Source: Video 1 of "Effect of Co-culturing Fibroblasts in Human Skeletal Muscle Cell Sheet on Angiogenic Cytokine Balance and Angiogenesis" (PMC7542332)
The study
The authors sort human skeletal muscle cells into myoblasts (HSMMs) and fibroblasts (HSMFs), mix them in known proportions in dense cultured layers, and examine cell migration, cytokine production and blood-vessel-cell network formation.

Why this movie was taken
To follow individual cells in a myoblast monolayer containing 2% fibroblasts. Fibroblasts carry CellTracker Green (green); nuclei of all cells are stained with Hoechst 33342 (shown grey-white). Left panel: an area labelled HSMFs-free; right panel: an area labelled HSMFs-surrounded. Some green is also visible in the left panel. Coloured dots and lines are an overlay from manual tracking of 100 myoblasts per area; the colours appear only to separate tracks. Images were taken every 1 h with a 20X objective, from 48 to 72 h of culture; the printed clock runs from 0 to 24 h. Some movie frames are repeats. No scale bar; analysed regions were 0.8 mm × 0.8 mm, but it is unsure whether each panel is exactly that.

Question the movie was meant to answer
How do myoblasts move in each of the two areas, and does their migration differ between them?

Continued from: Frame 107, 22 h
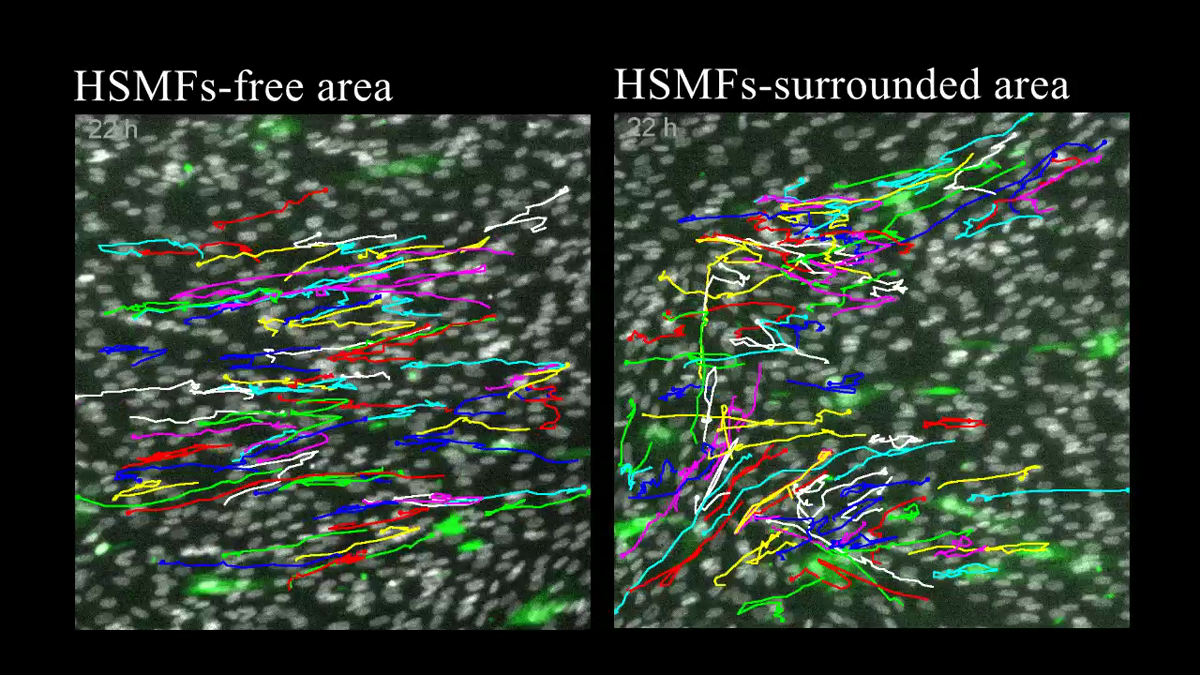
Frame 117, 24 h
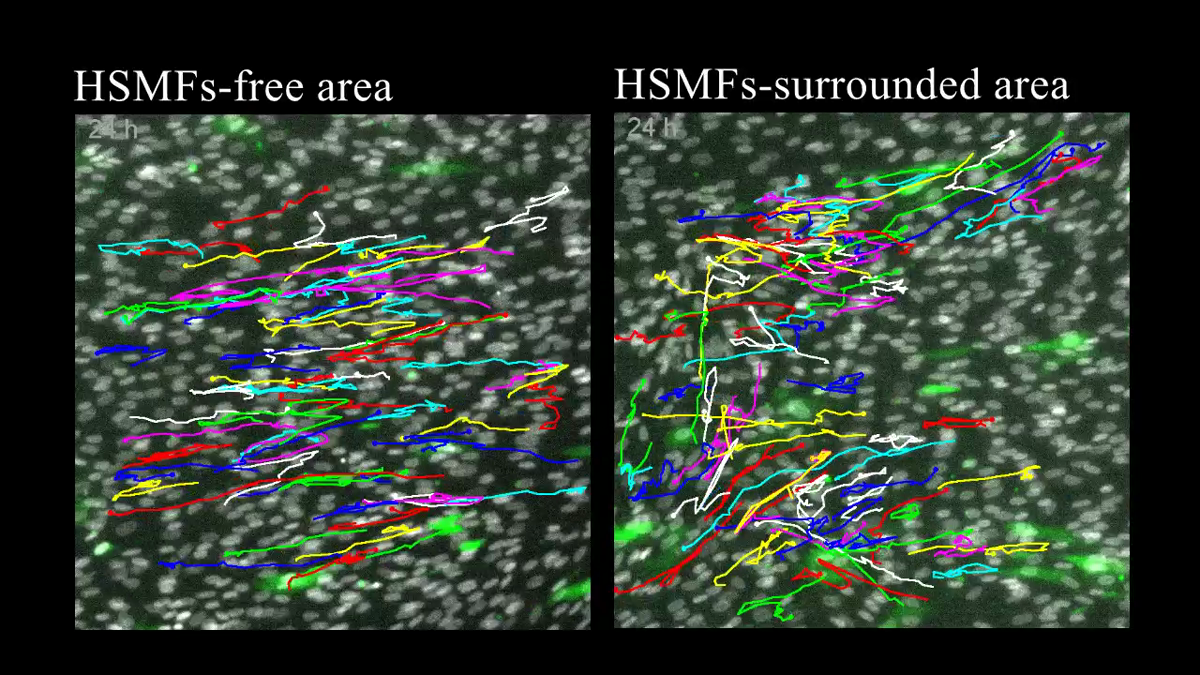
The surrounded area still shows fibroblasts and myoblasts moving without a common direction. The departing fibroblast probably passes the myoblast that had been ahead of it, which gains little ground. That weakens pushing and sustained guidance as explanations for their pairing. Lower down, several fibroblasts shift the same way. Two myoblasts advance toward where one of them had been, while another beside the group lingers. A hairpin myoblast farther up reverses again within its lane, so axis-bound shuttling occurs in both areas.

In the fibroblast-free area, the lower-left fibroblast slides farther inward, yet nearby myoblasts keep their axis. The fibroblast that came in at the upper left by 8 h is now past the middle, having covered about one nuclear length per hour along the shared axis, so fibroblasts too can travel far and straight in an aligned sheet. One upper myoblast turns nearly crosswise with no labelled cell beside it, the second such turn seen here. More edge tracks vanish in both areas, including the persistent lower runner's.

After 24 h, directional order differs most clearly: the drawn paths score about 0.9 against 0.67, where 1 means all parallel. Distance from the start differs less; the early lead of the fibroblast-free myoblasts is no longer detectable among the tracks that can still be followed from 8 h on. Fibroblasts may promote the disorder, but inherited packing could too, and many persistent cells are missing.

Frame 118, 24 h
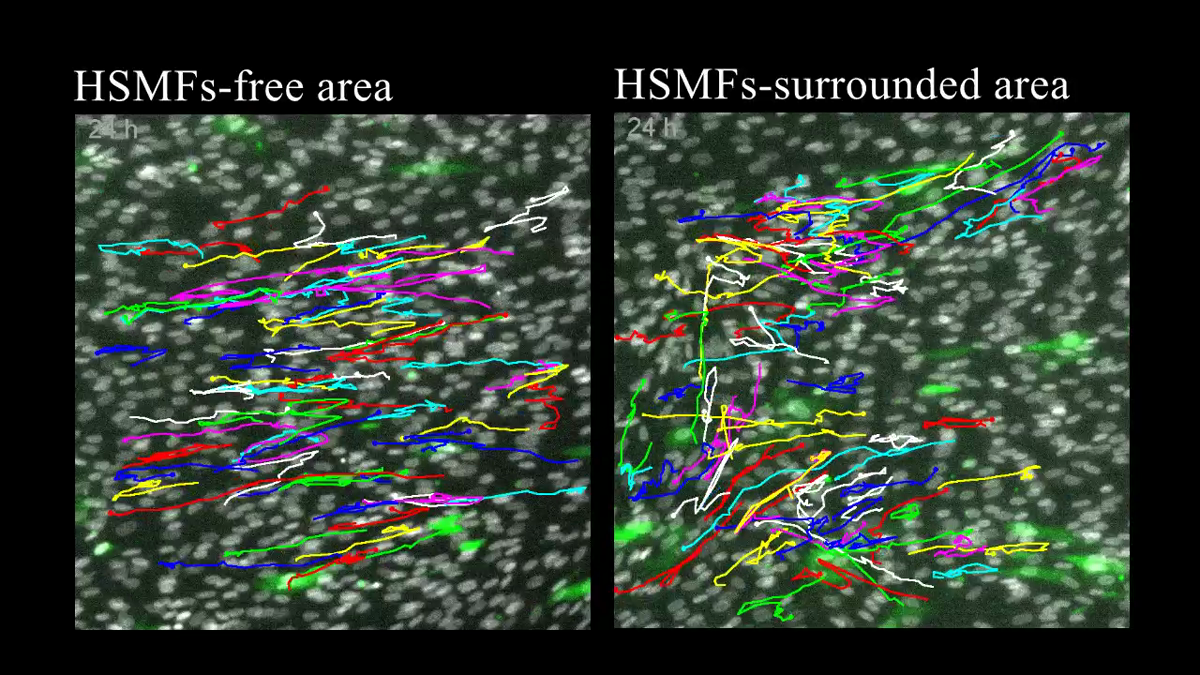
The sheet has not advanced: the clock still reads 24 h, and the myoblast nuclei, fibroblasts and tracks keep their positions, so this repeat says nothing about cells pausing.

The completed paths show that the local axes in the surrounded area are not all separate patches. In its lower half, several long myoblast paths curve gently from lengthwise to diagonal, so those cells probably steered gradually along a bending field of aligned neighbours. Only toward the left-hand perpendicular lane do routes meet abruptly, with right-angled turns and straight crossings. The paths pile up over time, however, so that lane partly records the past: about half of the longer steps there were steep before 12 h, but only about a quarter since. The patch may be slowly realigning, though few cells support this.

In C2C12 myoblast sheets without fibroblasts, alignment also breaks at mismatched points, and the matrix that myoblasts secrete can hold some of them still (PMC10019763). Fibroblasts could seed or stabilise such distortions through traction or matrix, but this one pair of areas cannot show that they caused them. The fibroblast-free paths remain mostly near-parallel, fitting a less distorted sheet.

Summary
The sheet behaves as a crowded, mobile layer in which each myoblast crawls under its own polarity while its neighbours' alignment sets the likely line of travel. At 0 h nuclei in the fibroblast-free area already share one axis (order about 0.8); in the surrounded area order is lower (about 0.64), mostly because of the left-hand and lower patches. By 4 h, fibroblast-free paths run both ways along that axis, while surrounded paths form lengthwise, perpendicular and diagonal groups and gain less ground. From 6 to 10 h, many cells in the fibroblast-free area double back within narrow lanes, so front and rear can swap without the axis changing. CellTracker-labelled fibroblasts move too, alternating between compact and stretched shapes. Myoblasts beside them sometimes travel with them (8 to 16 h) but often oppose them, so proximity does not dictate direction. Fibroblasts also enter the fibroblast-free area, along its top from 8 h and from its lower corners by about 20 h, yet it keeps its dominant axis to 24 h. The surrounded area keeps several axes, partly joined by curved routes.

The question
The movie answers this partly. Myoblasts migrate in both areas, with fast, slow and reversing cells in each. Directional order differs clearly: drawn paths score about 0.9 for parallelism in the fibroblast-free area and 0.67 in the surrounded area by 24 h. Net displacement differs early: at 4 h the median traceable myoblast is about 1.1 nuclear lengths from its start in the fibroblast-free area and 0.6 in the surrounded area. By 8 h, and later among fewer traceable cells, no difference is detected. Tracks vanish as cells leave view, under-representing persistent movers. Cause is not shown: there is one pair of areas, and orientation already differed at 0 h. The paper's companion movie gives some support: paths are near-parallel without fibroblasts (0.86) and less so with 5, 10 and 15% (0.63, 0.37, 0.20). But they are parallel again at 50% (0.83) and intermediate at 80% (0.56), so more fibroblasts do not simply mean more disorder, and each proportion is one field.

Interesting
First, myoblasts shuttle along nearly the same line in both areas (10 to 24 h). Neighbours or aligned matrix may fix the axis while polarity flips independently; neural progenitor sheets also run back and forth without a fixed head or tail (PMC11923915). I am confident of the shuttling, less so of the cause. Imaging a polarity reporter on grooved and flat substrates would test it.

Second, a perpendicular lane meets lengthwise paths in the surrounded area, visible from 2 h, where some cells turn and others cross; it was used less after 12 h. It may be an alignment defect. In C2C12 sheets, matrix secreted by the myoblasts holds some defects still, and perpendicular layers then slide over each other (PMC10019763); extra matrix from fibroblasts might do the same here. The lane is clear; the fibroblast role is a guess. Map orientation, fibronectin and cell height across many fields, then ablate fibroblasts or inhibit their contractility.

Third, two fibroblasts cross the upper fibroblast-free area in opposite directions from 8 h, each at about one nuclear length per hour along the myoblasts' axis, and one passes an oncoming myoblast with no turn by either. Aligned myoblasts may thus guide fibroblasts as much as the reverse. The movement is clear, the guidance a guess. Seeding labelled fibroblasts onto aligned and disordered myoblast sheets would test it.

